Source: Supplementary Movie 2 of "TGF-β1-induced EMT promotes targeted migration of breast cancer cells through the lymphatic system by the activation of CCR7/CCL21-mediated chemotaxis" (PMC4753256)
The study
The authors ask whether mouse mammary cells that have or have not undergone epithelial-mesenchymal transition (EMT) differ in how they move relative to lymphatic and blood vessel endothelial cells, using mouse footpad injections and a 3D bead co-culture.

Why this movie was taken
It is one of two time-lapse films of the bead assay; this one uses EpH4, the parental mammary epithelial line, with no EMT induction. Cells labelled with GFP (green) were coated onto Cytodex-3 beads and mixed 1:1 in a fibrin gel with beads coated with red-labelled endothelial cells (called DsRed; the methods say mCherry lentivirus). The red cells are probably human immortalized lymphatic endothelial cells (iLEC), but the caption does not say. The round objects are the coated beads. Single field, laser scanning confocal, x10 objective, z slices every 15 min; the text says 24 h in one place and 48 h in another. No clock or scale bar is visible in the first and last frames.

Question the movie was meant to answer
How do the green cells and the red cells behave over time on and around their beads?

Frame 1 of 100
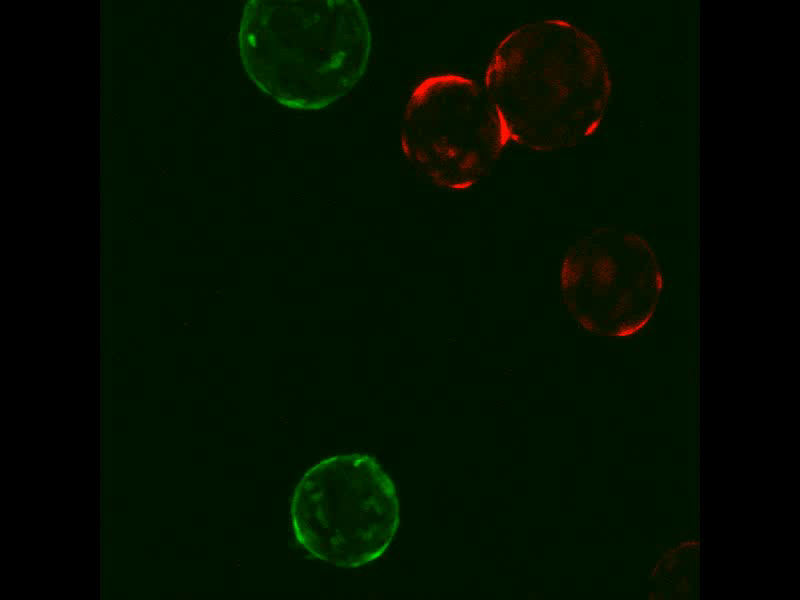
Two cell populations are starting out as coats on separate beads, with cell-free fibrin between them. Cytodex-3 beads carry denatured collagen, which cells normally grip through integrins. EpH4 cells are mammary epithelium, known to hold together through E-cadherin junctions, so without EMT they would be expected to stay as a sheet. Endothelial cells, probably lymphatic here, can sprout from beads in other fibrin assays, extending protrusions and digesting the matrix as they advance. The test is whether either population leaves its bead, and whether one moves toward the other.

At present both are essentially confined to their beads. The GFP-labelled EpH4 cells lie flattened in a thin, nearly continuous rim around two beads, with only slight roughness at the edge of the lower one. The endothelial cells form a patchier coat, either because coverage is incomplete or because individual cells express different amounts of the fluorescent protein. Where two endothelial beads touch, a strongly labelled, tapered cell or small group fills the cleft and probably bridges both surfaces. No long sprouts enter the gel and no EpH4 cell contacts an endothelial cell in view, although an optical section could miss extensions above or below it.

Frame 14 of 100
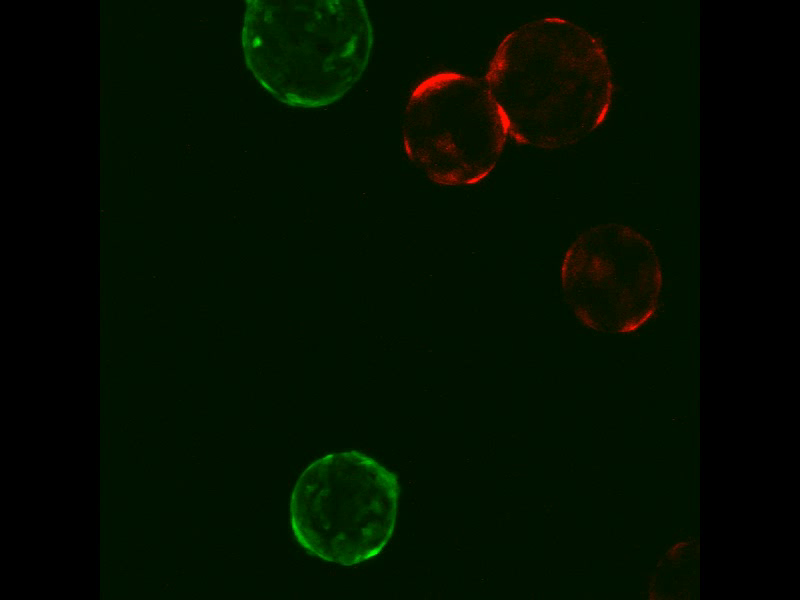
The endothelial cells are crawling over their beads rather than invading the fibrin. On the touching pair, a cell at the base of the smaller bead and one on the far flank of the larger bead slide gradually along the surface, while the strongly labelled cap on the smaller bead stays put. Whole-bead rotation would have carried the cap along too, so this is probably integrin-based migration on the collagen coat. The cell in the cleft flattens and draws out a tail along the larger bead, strengthening the idea that it bridges both surfaces.

The EpH4 coat stays continuous. On the lower bead its edge rises into a small, blunt bump, clearest late in the interval, while the earlier roughness on the opposite side smooths out. This fits local ruffling or cell shuffling within a cohesive sheet, though it could be an early protrusion; no cell detaches. At 15 min per frame, about 3 h has passed without a sprout or any contact between the two populations in view.

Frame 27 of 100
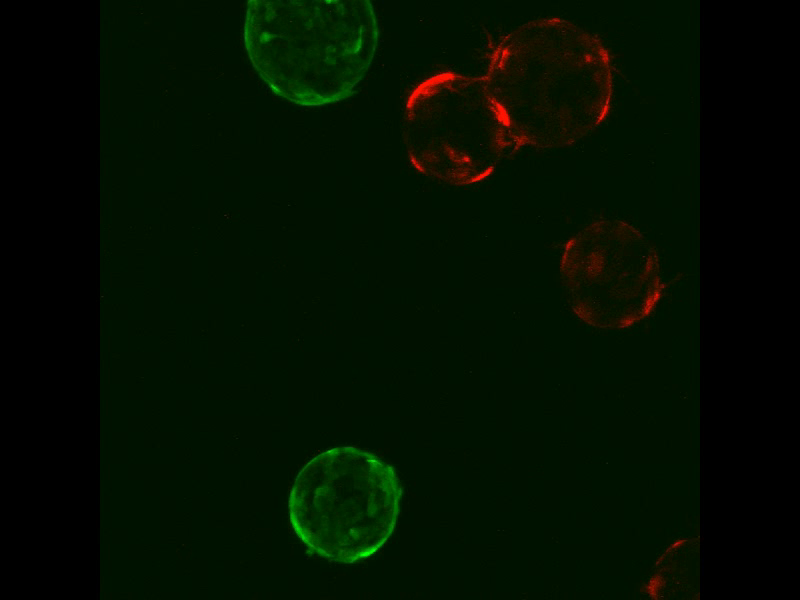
The endothelial cells have begun probing the fibrin, shifting from crawling over their beads to the first step of sprouting. Over about 3 h, hair-thin extensions appear and multiply on the larger touching bead, below the cleft and on both sides of the lone bead, while the brightest cell bodies stay on the surface. These are probably actin-driven filopodia gripping fibrin through integrins; whether matrix digestion has started cannot be seen. They point away from the EpH4 beads as well as toward them, which argues against strong attraction so far.

At the cleft, endothelial protrusions branch below the contact, and a thin, taut strand now runs from the capped cell to the larger bead, so the two coats are becoming linked by cells as well as by touch.

The EpH4 sheet remains cohesive. The lower bead's blunt bump has flattened, favouring ruffling over invasion, but a tiny nub has formed on the opposite edge and a short spike on the upper bead. No EpH4 cell leaves.

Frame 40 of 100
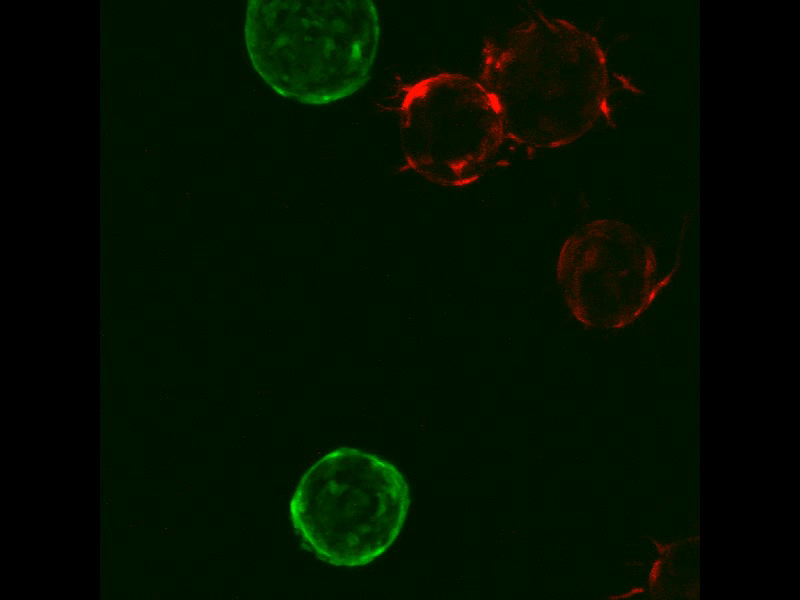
The endothelial cells have moved from probing to sprouting, pushing thicker processes into the fibrin. On the lone bead, the cell on the side away from the EpH4 beads steadily draws out into a tapered sprout with a hair-thin leading process, probably pulled forward by actin-driven protrusion with some local fibrin digestion. On another endothelial bead, cut off by the field's edge, a bright process stretches out from the flank and its base has just parted from the coat. Beyond the outer flank of the larger touching bead, a filament first seen joined to the coat thickens and loses its link; below the cleft, fragments also lie apart. They may be departing cells, or parts of sprouts whose connections lie outside the optical section.

The capped cell sends several short spikes toward the upper EpH4 bead, closing the gap from nearly half a bead diameter to about a quarter. Sprouts elsewhere grow away, so outgrowth still looks broadly undirected. The taut strand from that cell is no longer distinct, so that link between the beads was probably temporary.

The EpH4 cells keep their cohesive coat. The upper spike has withdrawn, and the lower bead's nub remains small. That bead's outline is slightly wider, from coat thickening or a focus shift.

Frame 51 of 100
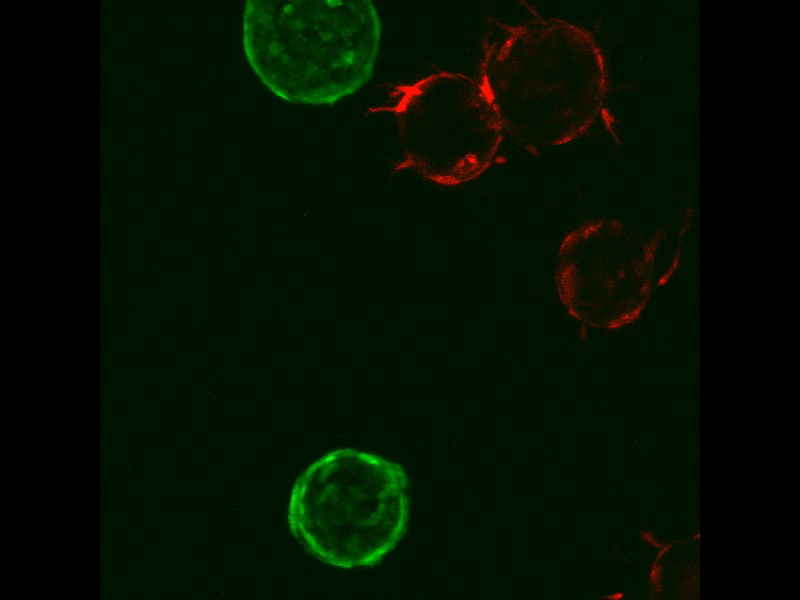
An endothelial cell appears to be leaving the lone bead, going from sprouting to migrating through the fibrin. Its sprout stays anchored until late in this interval of almost 3 h. Its rear then comes free and leaves a visible gap, while the leading process still points away from the EpH4 beads. This fits front traction followed by release of rear adhesions, though a thin tether could lie outside the section. The bright piece freed from the bead at the field's edge drifts farther off too, so this is not unique. A second, fainter process rises behind the departing cell, and a new branched process grows from the bead's underside, so one bead is sprouting both away from the EpH4 beads and toward the lower one.

The capped cell gathers its short spikes into fewer, thicker processes. The longest approaches the upper EpH4 bead but passes beside it without contact, so this could be attraction or chance. Several segments below the cleft and beyond the larger bead fade, through withdrawal or leaving the focal plane.

The EpH4 cells still stay together. On the lower bead, the nub flattens, a blunt shoulder forms opposite, and the rim looks doubled in places, perhaps through cell layering or ruffled edges.

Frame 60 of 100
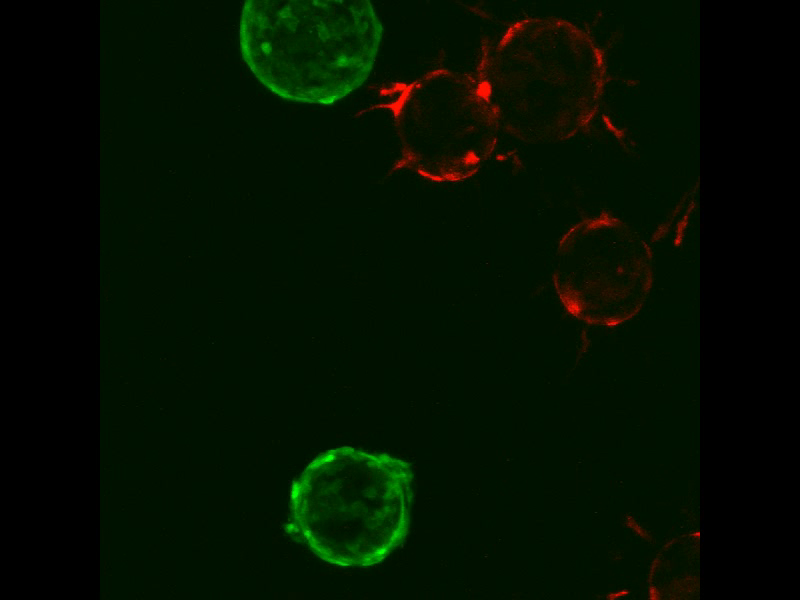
Endothelial cells now appear to be leaving their beads at several sites, so the earlier detachment was not isolated. Over roughly 2 h, the freed cell beside the lone bead carries its rear farther outward, which supports whole-cell migration over simple retraction. The second process runs alongside it, converging near the tips, and its base also pulls clear; it may share a path through the fibrin or belong to the same cell. A cell on the larger touching bead's outer flank likewise opens a small gap behind its rear, though tethers outside the section remain possible.

On the lone bead, a cell body gathers near the base of a lengthening lower process, perhaps feeding the next sprout. The cleft cell instead shortens and rounds, probably by releasing part of its adhesion; no division is visible. The capped cell's longest process extends slightly, still passing the EpH4 bead without contact, while a shorter upper process edges toward the coat.

The lower EpH4 bead's shoulder grows more ragged, and a small knob emerges opposite late on. Both remain attached, so the sheet is locally remodelling or piling up, not dispersing.

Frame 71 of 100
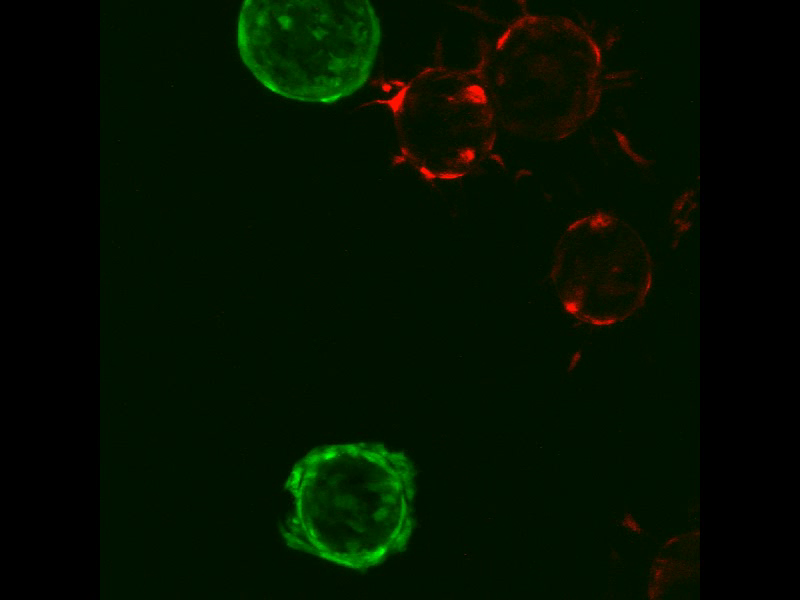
The endothelial cells push farther into the fibrin, though not every departing cell may last, while the EpH4 cells build outward without leaving. Over almost 3 h, the cell off the larger touching bead roughly doubles its distance from the coat, but its rear once stretches back most of the way, so a tether is not excluded. Beside the lone bead, the brighter freed cell turns beaded and breaks into bright specks late on; it may be dying, contracting or tilting out of the section. The lone bead's lower process loses its visible link and persists as a short, separate segment. The bright cell body behind it stays on the bead, weakening my idea that it was feeding that sprout.

The cleft cell spreads onto the smaller bead, so its rounding was probably a step in repositioning rather than the start of departure. The capped cell's longest process thins at about the same length. Its upper process, with a bright knob, reaches to within a small fraction of a bead diameter of the upper EpH4 coat, so this one is closing in.

On the lower EpH4 bead, ragged flaps now rise on several sides outside a continuous inner rim, strengthening the case for layering, perhaps from proliferation or crowding. The upper coat stays smooth, so this outgrowth varies between beads.

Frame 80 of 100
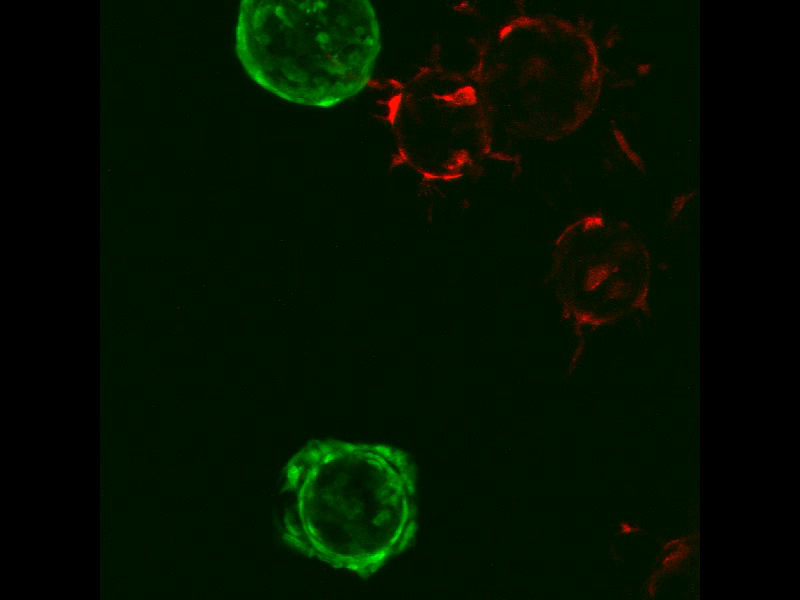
The endothelial cells are now reworking their sprouts more than dispersing, and one may have reached the EpH4 coat. Over just over 2 h, the capped cell withdraws its longest process and flattens against its bead, while its upper process meets the upper EpH4 rim in projection. A faint, curved DsRed thread appears in line with it over the coat's face where there was none before. This is probably the process creeping over the epithelium, although overlap in depth could look the same. Losing one process while keeping another fits exploratory probing, and does not prove attraction.

On the lone bead, the bright cell body crawls from the rim across the bead face, while the lower process again shows a thread to the bead. My earlier reading of a separate segment was probably wrong, unless a new process has followed its track. Of the pair freed beside that bead, the brighter, fragmented one has gone from view and only the fainter spindle remains. New filopodia fan below the smaller touching bead, and a process near the cleft reaches toward a previously separate segment. The cell off the larger bead barely advances, so its movement is intermittent.

The lower EpH4 bead's flaps broaden around its inner rim, still attached, further supporting layering without dispersal.

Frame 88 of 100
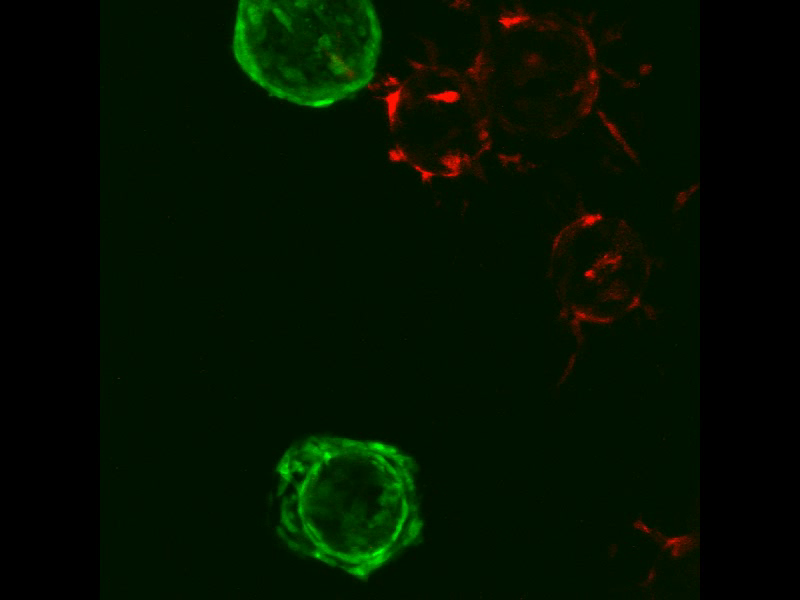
The endothelial cells keep extending and reversing. Over about 2 h, the faint DsRed thread over the upper EpH4 coat strengthens into a persistent streak. It starts as a continuation of the capped cell's upper process, then loses its visible link at the rim and shifts inward. An endothelial process probably advanced along the epithelial surface and then either separated or dipped out of the section; overlap in depth remains possible. Bright GFP signal lies along the streak, so EpH4 cells may be directly beneath it, but they neither part nor move out to meet it.

The cell off the larger bead stretches back until its rear nearly meets the coat, so it may have kept a tether, or be reversing. The process near the cleft loses its visible link early and persists as a short branched segment, while the fan of filopodia withdraws. The lone bead's lower sprout lengthens as its base link thickens, supporting one continuous, anchored process, and a second process grows from the same underside.

On the lower EpH4 bead, the outer flaps lift slightly farther from the inner rim, leaving clearer gaps, yet remain joined. The layers are loosening or spreading, with no cell dispersing. The upper coat's rim is thickening as well.

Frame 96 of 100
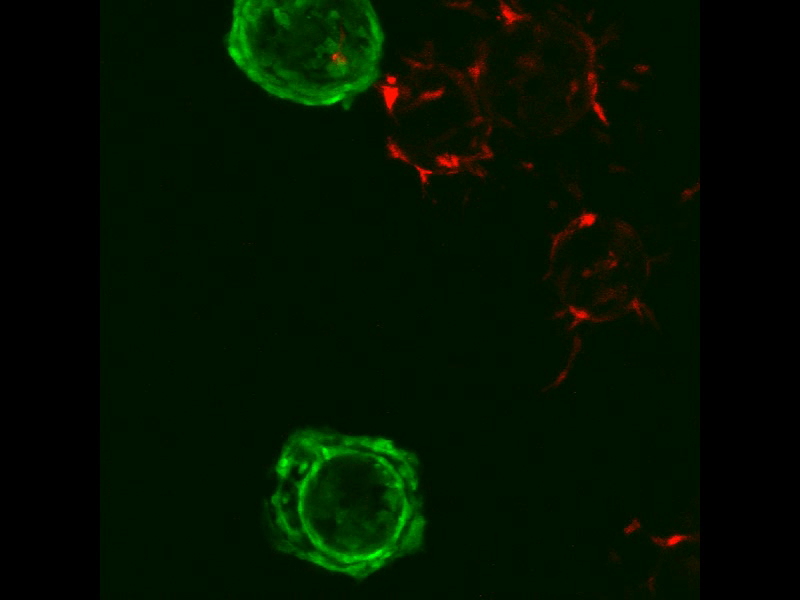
Endothelial extension and retraction are now nearly in balance. Over about 2 h, the cell that seemed to have left the larger touching bead shortens from its far end and draws back against the coat as a compact, bright body. It either kept a tether and contracted along it, or re-attached after a brief excursion. Near the cleft, the segment rejoins the coat as one thin process, then parts again, leaving a small fragment at the former tip. Meanwhile the lone bead's lower sprout creeps outward with its base link thinning again, and its neighbour on the underside lengthens too.

The capped cell contracts to a wedge and a small knob, close against the edge of the upper EpH4 coat. The DsRed streak over that coat persists but condenses into a spot with a thread pointing elsewhere. It is no longer joined to the capped cell in view, so it may be a fragment of that cell or belong to another one.

The upper EpH4 rim keeps thickening and now looks doubled, with a small nub, so layering is not unique to the lower bead, though focus could contribute. The lower bead's flaps remain joined, and no EpH4 cell leaves.

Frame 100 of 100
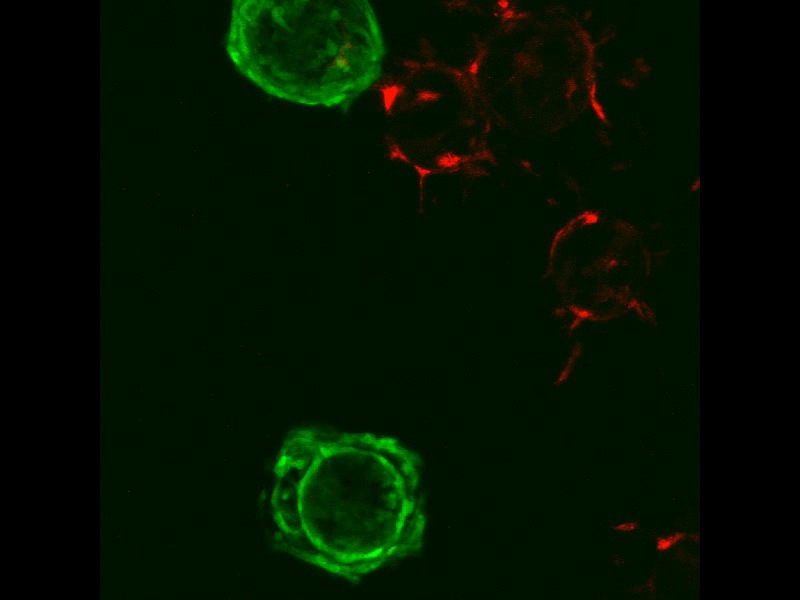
The endothelial cells end the movie still exchanging one protrusion for another, with little net advance. In this last hour, a cell beneath the smaller touching bead turns a short stub into a thin, straight process, fastest in the first half hour, probably filopodial actin pushing into fibrin. Meanwhile, the capped cell's knob merges back into its wedge, which stays against the edge of the upper EpH4 coat, and the lone bead's lower sprout loses its fine leading tip, so its outward creep has stopped. The cell atop that bead flattens into a smooth arc along the surface. The DsRed spot over the upper EpH4 coat shifts and branches slightly, but contact remains unproven.

The EpH4 layers hold their arrangement, and the upper coat's nub sharpens into a short spike that stays attached. A faint GFP fragment beside the lower bead's flaps is more likely an edge leaving the section than an escaping cell.

Over about 25 h at 15 min per frame, the endothelial cells sprout and retract without clear direction, while EpH4 cells stay cohesive but spread to nearly double the lower coat's outlined area, as expected of growth or layering without EMT.

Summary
Endothelial cells and EpH4 epithelial cells start as coats on separate beads in fibrin and use them differently. By about 3 h the endothelial cells crawl over their beads. Thin processes enter the fibrin by about 6.5 h and thicken into sprouts by about 10 h, probably through actin-driven protrusion and integrin grip. Between about 10 and 15 h, pieces or cells part from three beads, including one at the field's edge. Their fates differ. Of two spindles that leave the lone bead, the brighter fragments and disappears at about 17.5 h, while the fainter one drifts to the field's edge. The cell off the larger touching bead later returns to its coat. After about 20 h, extension and retraction nearly balance.

The EpH4 cells begin as a thin rim that ruffles locally. The lower coat widens from about 10 h, builds ragged flaps from about 15 h, and by 22 h has separate inner and outer layers; its outlined area nearly doubles over the movie. The upper coat thickens more gently from about 18 h. No clear escape occurs, consistent with retained junctions, though E-cadherin was not imaged. Times assume 15 min per frame, giving about 25 h.

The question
This movie answers the question partly. The contrast in behaviour is clear: endothelial cells sprout, retract and occasionally seem to detach (frames 40, 60, 88 and 100), while EpH4 cells remain a cohesive, thickening coat (frames 1, 60 and 100). Directed movement is less settled. EpH4 cells show no clear movement toward endothelial cells, and endothelial processes point both toward and away from them. One endothelial process closes on the upper EpH4 coat, meets its rim in projection at about 18 h, and a DsRed thread then runs over the coat (frames 80, 88 and 100). This may be contact, but depth overlap could explain it. In the companion film, GFP-labelled cells, presumably EMT-induced, leave their beads early and fill much of the gel, so the assay can show dispersal that EpH4 cells do not make here. A single field with few beads and no EpH4-only control still cannot test attraction.

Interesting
1. The lower EpH4 coat encloses a cell-free gap between its layers by frame 100. It could be an early lumen, since a clone derived from EpH4 forms hollow cysts in collagen gels [PMC1802066], or just buckling from crowding. I am confident of layering, not of a lumen. Staining ZO-1, podocalyxin and laminin, with EdU for proliferation, would test this.

2. Two endothelial processes leave the lone bead side by side, converging near their tips (frame 60); then the brighter breaks into specks and vanishes (frames 69 to 73). They may share a path through the fibrin or belong to one cell, and the loss could be death or movement out of the section. Confidence is low. Sparse cell labelling, a caspase reporter and the full z-stack would distinguish these.

3. The EpH4 beads and the endothelial beads draw closer: the smaller endothelial bead and the upper EpH4 bead end about 15% nearer, centre to centre, and the two groups shift in opposite directions, so uniform stage drift cannot explain it. Cell traction may be contracting the gel, making contact likelier without attraction. Confidence is moderate for convergence and low for its cause. Fiducial particles and blebbistatin would test this.

